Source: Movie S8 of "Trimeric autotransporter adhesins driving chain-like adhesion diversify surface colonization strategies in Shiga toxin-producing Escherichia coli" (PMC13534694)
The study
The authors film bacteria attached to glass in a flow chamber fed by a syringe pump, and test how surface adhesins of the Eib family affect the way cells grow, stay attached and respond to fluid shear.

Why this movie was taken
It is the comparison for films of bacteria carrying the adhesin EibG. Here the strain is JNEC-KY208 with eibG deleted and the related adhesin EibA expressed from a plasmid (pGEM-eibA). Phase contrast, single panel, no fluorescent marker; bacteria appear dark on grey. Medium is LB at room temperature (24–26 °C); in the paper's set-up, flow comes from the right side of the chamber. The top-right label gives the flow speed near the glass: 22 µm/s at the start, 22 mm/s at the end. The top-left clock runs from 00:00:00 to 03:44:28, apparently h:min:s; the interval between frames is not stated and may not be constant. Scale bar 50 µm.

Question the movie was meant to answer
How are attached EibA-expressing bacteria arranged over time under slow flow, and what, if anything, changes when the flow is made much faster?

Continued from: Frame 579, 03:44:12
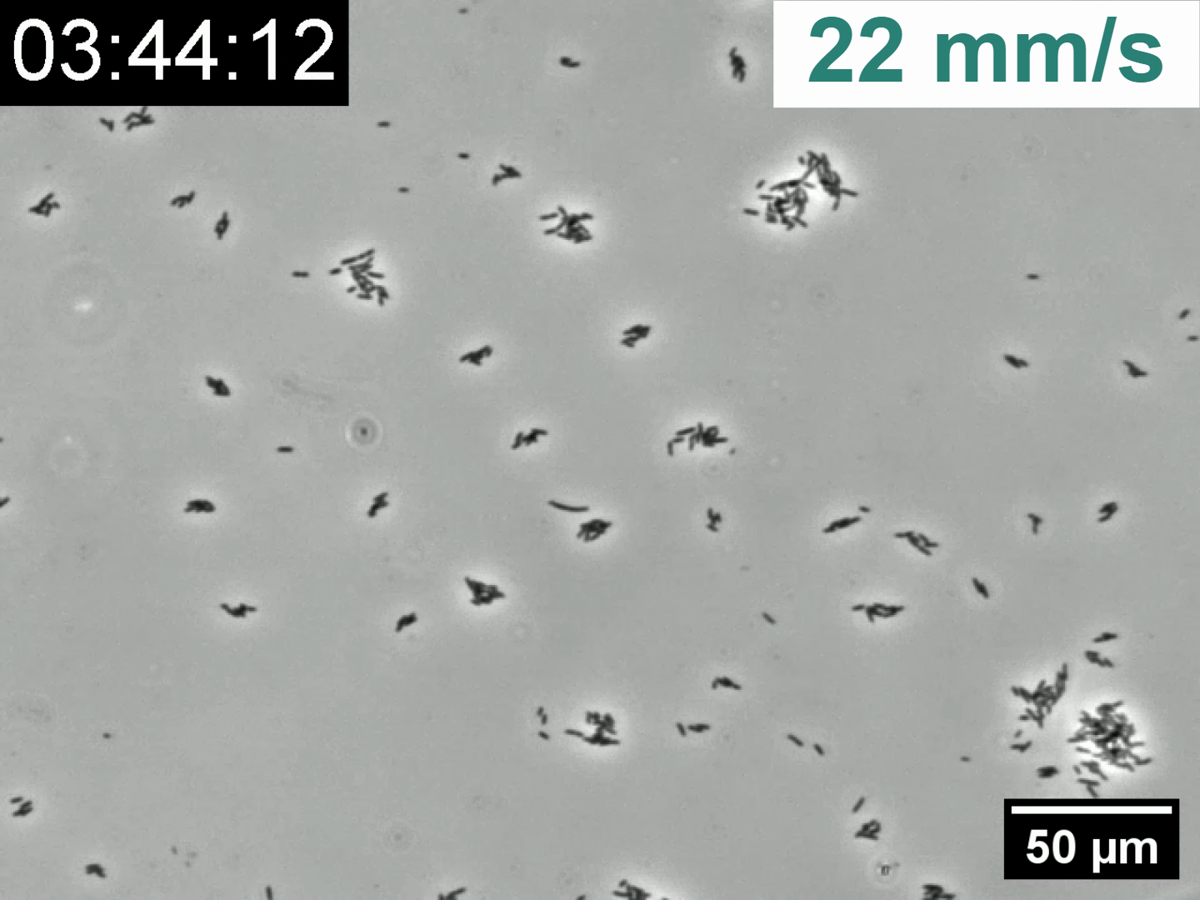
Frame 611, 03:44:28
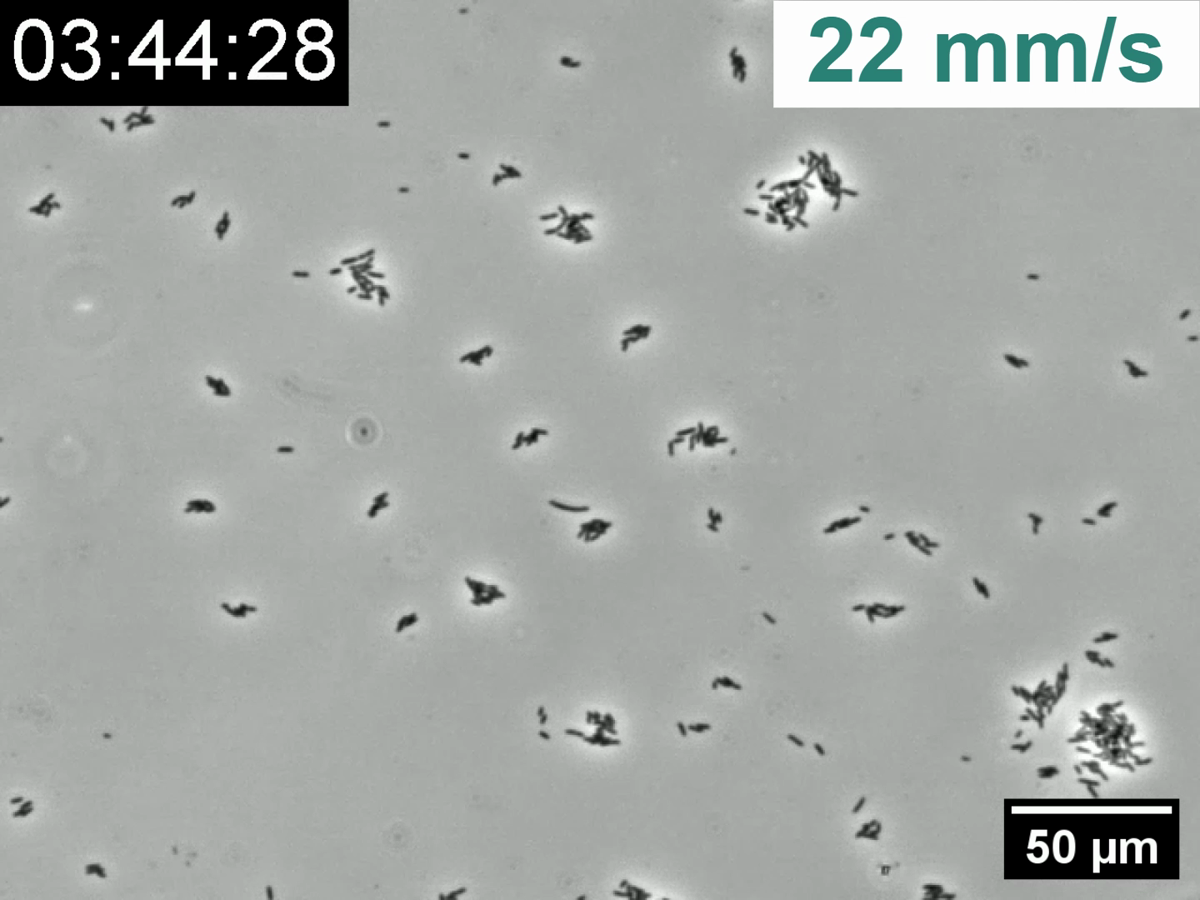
The remaining bacteria hold against the fast flow, and the few contacts that fail now shift cells rather than release them. I see no clear loss of a cell in these 16 seconds. Between 03:44:17 and 03:44:20, the elongated group right of centre loses its downstream end cell, which stops about 3–4 µm farther downstream. Seconds later, a cell leaves the compact group nearer the upstream edge and also stops, nearly 5 µm away. Both hold to the end.

At 22 mm/s a free cell would cross those gaps in under a millisecond, so each probably stayed in contact with the glass and rebound, or was caught by an unseen tether. Adhesin stalks, probably only tens of nanometres long, could not span the gap, so the likeliest reading is that a cell–cell contact failed while surface adhesion survived or re-formed.

Overall, EibA-expressing cells form small, scattered clusters under slow flow, without long chains. Fast flow removes about half of the separate cells and groups, mostly small ones, but leaves about three-quarters of the attached cell area, because most clusters loosen without dispersing. EibA's own share remains untested here.

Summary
Rods carrying a plasmid for EibA, a trimeric outer-membrane adhesin, lie attached to the glass while slow flow brings LB and removes loose cells. At 00:00:00 the bacteria are mostly scattered singles and pairs, plus a few aggregates. Until about 03:42:50 many of them grow and divide in place. Some daughters stay, hinging or folding beside their sisters, so pairs become small, compact clusters (02:16:00, 03:30:00). Other daughters leave abruptly and a few cells settle. Gain exceeds loss: attached cell area roughly doubles by 03:42:02, a net doubling time of about 3.3 hours, but the gain goes into existing sites, so the number of separate cells and groups stays near 120 in the area counted and the field looks sparse. I saw no clear capture of cells by clusters.

When flow rises to 22 mm/s, shear strips off many singles, pairs and cluster arms, mostly within eight seconds. Held cells pivot, and stacked clusters splay downstream. After about 03:43:33 losses become rare. By 03:44:28 about half of the 147 cells and groups counted just before the jump are gone, including two-thirds of the smallest but under a quarter of the largest, and about three-quarters of the attached cell area remains. Several contacts per cell or group, partly EibA perhaps, probably share the drag.

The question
The movie answers this clearly for arrangement and flow response, but not for EibA's own role. Under slow flow, attached bacteria form small, irregular or side-by-side clusters among many singles, without long chains (00:00:00, 02:16:00, 03:30:00). This agrees with other work in which EibA gave small clumps but, unlike EibG, no chains (PMC12511318). Fast flow removes many weakly held cells and opens clusters into flatter groups extended downstream, but most clusters keep their sites (compare 03:42:52 with 03:44:28). Attachment is therefore mixed in strength, and strong for a substantial fraction. EibA gave little adhesion to plastic in that study, so other structures such as fimbriae may hold these cells to glass. One field without an EibA-free control cannot show how much adhesion or clustering EibA causes. A companion film in the same set, probably of EibG cells, shows many long end-to-end chains drawn out along the flow, which this field never develops; it differs too much in density and growth to compare adhesion.

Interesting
First, some contacts between cells fail while adhesion to glass survives or re-forms: cells leave groups, stop 3–5 µm downstream and hold. This happens under fast flow (03:43:08, 03:44:17 onward) and already under slow flow (02:33, 03:11). It could mean rolling or rapid rebinding; one arriving cell also held within a second (03:42:46) and survived the fast flow. I am confident of the displacement, less of the mechanism. High-speed imaging with an eibA deletion or a binding-head mutant would test it.

Second, under slow flow the downstream part of a rod or group leaves more often than the upstream part, in about 58 of 90 sudden part-losses. Anchoring near one pole could explain this, but some of those steps may be folding or pivoting, so confidence is moderate. Reversing the flow, scoring many divisions and labelling surface EibA would test it.

Third, two long rods barely change length in over three hours while neighbouring groups grow: one near the centre (about 13.6 µm), which survives fast flow, and one below the upper aggregate (about 10.6 µm), which is lost at 03:43:07. Under flow, *E. coli* can include non-dividing cells that are attached more firmly and symmetrically (PMC11263347); these rods might be such cells, but the second shows that stasis does not guarantee a lasting hold. I am fairly sure of the stasis, unsure of the cause. Viability and membrane-potential dyes, plus detachment measured against cell length, would help.

